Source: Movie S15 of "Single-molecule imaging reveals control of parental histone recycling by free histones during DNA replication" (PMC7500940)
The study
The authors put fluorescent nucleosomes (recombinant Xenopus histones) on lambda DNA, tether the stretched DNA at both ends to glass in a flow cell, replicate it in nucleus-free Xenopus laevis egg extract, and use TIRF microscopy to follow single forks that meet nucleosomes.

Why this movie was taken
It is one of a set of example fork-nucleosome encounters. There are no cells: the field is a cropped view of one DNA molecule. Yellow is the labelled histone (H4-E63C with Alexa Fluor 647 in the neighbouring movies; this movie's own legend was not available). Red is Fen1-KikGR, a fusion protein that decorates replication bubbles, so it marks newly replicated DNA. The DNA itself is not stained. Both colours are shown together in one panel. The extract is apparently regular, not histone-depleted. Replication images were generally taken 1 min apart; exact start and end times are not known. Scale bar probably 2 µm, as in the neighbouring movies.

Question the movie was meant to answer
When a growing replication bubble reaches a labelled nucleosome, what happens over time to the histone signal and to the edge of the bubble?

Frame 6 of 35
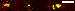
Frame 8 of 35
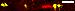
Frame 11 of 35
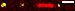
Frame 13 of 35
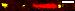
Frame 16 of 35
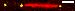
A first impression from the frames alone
DNA containing the bubble lengthens as it is copied, while unreplicated DNA ahead shortens. Seen: read by eye (about ±0.2 µm, bar taken as 2 µm), the middle nucleosome and the farther paired nucleosome are about 4.7-4.9 µm apart in frames 2-6. They are about 5.5 µm apart by frames 8-9, about 6 µm by frame 11 and about 6.4 µm by frame 16. The change starts with the first Fen1 signal and keeps one direction, while the fork facing the middle nucleosome is still micrometres away. The middle-to-far distance falls from about 3.6 to 2.7 µm over frames 9-16, although part of that drop is the far cluster losing its outer lobe. Earlier notes called the movement slack DNA, but random slack should not track bubble growth this closely. Established: two daughter duplexes sharing one tension should each be less extended per base pair, the opposite of this. Inference: copying may strip unlabelled extract nucleosomes and release wrapped DNA. Positive supercoils may instead compact the DNA ahead, or that DNA may be assembling into chromatin. If so, micrometres of Fen1 overstate copied base pairs, and the apparent fork speed near 1 kb per minute is inflated.

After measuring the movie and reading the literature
Bubble region lengthens while uncopied DNA shortens
On one DNA molecule held at both ends in frog-egg extract, the stretch holding a growing replication bubble became about a third longer while the uncopied stretch ahead became about a quarter shorter, carrying a marker nucleosome more than a micrometre before the fork reached it; other molecules showed one half of this or neither clearly.

What is missing comes first: no movie here tracks spacing in replication-blocked, histone-depleted or torsion-released DNA, so the cause cannot be tested, and both halves of the finding occur together in only one of five replicating molecules.

Movie S15 follows one λ DNA tied down at both ends and partly packed into nucleosomes by extract. Labelled nucleosomes serve as landmarks. Tracking reproduces the first reader's distances: the interval holding the bubble grows from about 4.7 to 6.4 µm over frames 2-16, and the uncopied interval falls from about 3.7 to 2.7 µm. The fork is still 0.7-2.6 µm away, and the right landmark barely moves. Spacing rises with bubble length (slope 0.34, r=0.97), but both also rise with time. The uncopied interval is constant until frame 9, about 0.2 µm of its later loss comes from the left cluster dimming, some change precedes visible Fen1, and the trend reverses slightly in frames 16-20 before the fork passes.

Across the five replicating molecules, 3 of 5 bubble-containing intervals lengthen (S15, S13, S9 right); S9's left interval is flat and S8's changes within noise. Uncopied intervals shorten in 3 of 3 (S15, S8, S16), but drift begins before clear Fen1 in each, and S16's left landmark moves against prediction. S9's right interval lengthens and then returns from 5.30 to 4.84 µm once DNA outside it is copied. This is the best single hint of redistribution, in one molecule, although all its landmarks also end about 3 px left.

The preferred reading, inferred at about 55%, is that copied DNA is more extended per base pair than chromatinised uncopied DNA. Nucleosome stripping without full repacking is a plausible but untested cause: the source says nucleosomes hold the slack and eviction is commonest. Time-dependent compaction of uncopied chromatin is a strong rival; supercoiling is not excluded. The claim of inflated fork speed is not established.

The source plots the drift in Fig. 4D without discussing it in the passages read. The images of Fig. S3C and S5 were not viewed. The nearest outside paper opened, PMC10041109, shows extract compaction without replication; PMC7615807 and PMC6381796 showed no such measurement. Older assay papers were not read.

The practical point is narrow: in S15 a nucleosome moved about 1.4 µm untouched, so displacement should be scored against neighbouring landmarks before it is called sliding. Geminin-blocked and histone-depleted molecules, tracked the same way, would decide between the readings.

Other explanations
1. Uncopied chromatin compacts by itself over time and the bubble passively takes the length (25%). For: drift before clear Fen1 in S8, S15 and S16; S16 spacing 4.94 to 4.06 µm in frames 1-5; time and bubble length are confounded in S15. Against: S9 right interval shrinks again after copying outside it. Needs geminin-blocked molecules.
2. Positive supercoils compact DNA ahead (10%). For: end fill-in adds several biotins, so torsional constraint is possible. Against: topoisomerases in extract (established knowledge). Untested, not excluded.
3. Random slack or thermal motion (about 5%): 10 px against 0.5 px noise in S15.
4. Stage drift or crop artefact: under 3% for S15 (right landmark nearly still; authors drift-aligned); may contribute to late S9 motion.
5. Nucleosomes sliding on DNA without fork contact (5%): left and middle moved together in S15, which sliding does not require.
6. Lobe loss: explains about 0.2 of 0.9 µm shortening, none of the lengthening.

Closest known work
Nearest opened: PMC7500940 (the source): plots the drift in Fig. 4D and reports that nucleosomes shorten λ DNA and extract chromatin takes up about 30% slack. Left as new: the measured opposite length changes of bubble and uncopied intervals, and nucleosome displacement before fork contact.
PMC10041109 (opened, passages): single DNA compacts about 60% in interphase Xenopus extract; no replication.
PMC7615807 (opened, passages): same lab, cohesin pushed by forks, sister DNAs collapsing; no bubble-extension measurement found.
PMC6381796 (opened, passages): same lab, fork barriers; nothing on extension found.
PMC3457989 (search abstract only): nucleosome assembly shortens DNA in tweezers; no replication.
Yardimci 2010 and Loveland 2012, known from memory and not read, could contain it.

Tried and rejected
Simple peak tracking of the paired cluster could not separate its lobes; replaced by two-Gaussian fits. Per-bp extension ratio: unstable across three edge corrections, rejected. S7 as control: cluster separation wanders by about 2 px without trend and its left edge fades; different extract, 11 min only. S8's spot at x=16 is off the DNA axis, not used. S8's two-sided bubble interval (2.10 to 2.21 µm) is too short a record. S9 left interval: flat, counted against. My earlier argument that S15's middle nucleosome turns back once the fork passes it is withdrawn, because the reversal starts in frames 16-20, before passage. Fork-speed inflation: not established; the mean of about 640 nt/min uses average λ length.

